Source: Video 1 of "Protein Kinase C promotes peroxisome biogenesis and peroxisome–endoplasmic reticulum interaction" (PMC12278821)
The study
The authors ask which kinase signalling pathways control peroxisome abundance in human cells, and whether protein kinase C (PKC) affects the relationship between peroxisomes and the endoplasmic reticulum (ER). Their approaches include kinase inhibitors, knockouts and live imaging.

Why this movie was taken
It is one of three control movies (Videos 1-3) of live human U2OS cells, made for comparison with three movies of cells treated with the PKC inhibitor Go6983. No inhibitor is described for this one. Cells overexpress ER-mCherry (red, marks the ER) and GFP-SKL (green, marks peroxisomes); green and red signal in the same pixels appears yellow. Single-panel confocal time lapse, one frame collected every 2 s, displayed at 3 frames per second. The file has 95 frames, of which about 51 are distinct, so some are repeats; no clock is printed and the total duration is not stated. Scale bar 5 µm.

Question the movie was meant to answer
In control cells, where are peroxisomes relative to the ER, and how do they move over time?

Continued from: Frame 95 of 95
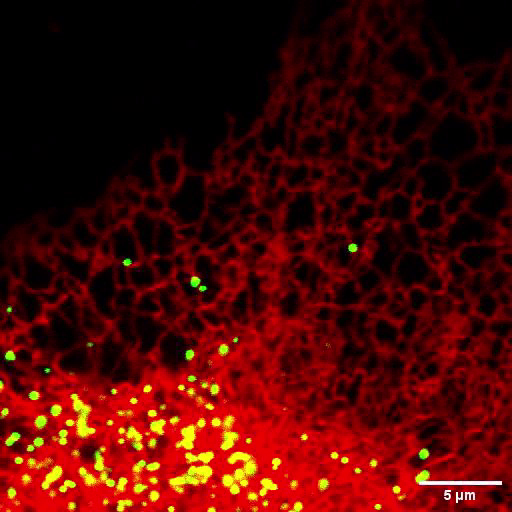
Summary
In this U2OS cell, ER-mCherry outlines a dense, probably perinuclear ER that thins into a tubule network, while GFP-SKL imported into the matrix marks peroxisomes. From other work, ACBD5–VAP tethers hold the two membranes together and restrain peroxisomes (PMC5294785), and motors occasionally move them along microtubules. The file holds 19 distinct images, each repeated about five times, so at 2 s per image it spans about 36 s. Throughout, ER polygons were redrawn in every 2 s step while the cell edge stayed largely in place. Isolated peroxisomes typically moved 0.15–0.45 µm per step. In the first 10 s (frames 1–26), a small peroxisome crept inward about 1.8 µm. At 10–12 s (frames 26–31), another moved about 1.1 µm outward, then back. At 20 s (frame 51), several moved 0.5–0.9 µm, partly reversing earlier moves. From 26 to 36 s (frames 66–91), two upper-left peroxisomes converged, moved together and apparently circled. Overall, the leftmost peripheral peroxisome ended about 0.4 µm and the right-hand one about 0.8 µm from its start. The closing stillness is repeated frames.

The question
The movie answers it partly. Most peroxisomes lie within the dense ER, and the few peripheral ones usually sit on or beside tubules (frames 1, 26, 51, 71 and 95). Overlap in the dense region says little, because ER fills nearly all the space, and confocal resolution cannot prove tethering; contact was sometimes uncertain in ER-poor gaps. Motion is clearer: mostly short, irregular, often reversing moves. Steps of 1 µm or more (frames 11, 26, 31, 91) all fall to what is probably one organelle. Directed motion is rare and short: two small peroxisomes moved steadily inward (frames 6–26 and 66–86), and the large upper-border peroxisome drifted about 1.6 µm; none crossed the cell. The 2 s spacing and focus changes limit tracking. One control cell cannot show whether PKC affects any of this.

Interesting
1. Peripheral peroxisomes stay local although adjoining ER polygons change repeatedly. Their hold may not require a fixed tubule; tethers could turn over, or the cytoskeleton could anchor them. The persistence is fairly certain, the cause is not. ACBD5 or VAPA/B depletion and brief nocodazole, with microtubules labelled and faster volumetric imaging, would separate these.

2. Two upper-left peroxisomes approach, abut and change relative position without separating far (frames 61–95). This could be transient peroxisome–peroxisome contact, which is known from other cells (PMC7041636), a shared track or chance. I am moderately sure they stay close, and less sure of the circling, because identities rest on size and brightness. Photoactivating one peroxisome would settle identity; comparing pair lifetimes with simulated random encounters would test for contact.

3. Two of the smallest peroxisomes move steadily toward the cell interior, about 1.7 µm over frames 6–26 and 1.4 µm over frames 66–86, while larger neighbours jitter. Small peroxisomes may have fewer ER tethers, or dynein may be carrying them. The tracks are fairly clear, though both organelles dim at times; the link to size is a guess from two cases. Tracking many peroxisomes by size, with dynein inhibited or microtubules removed, would test it.

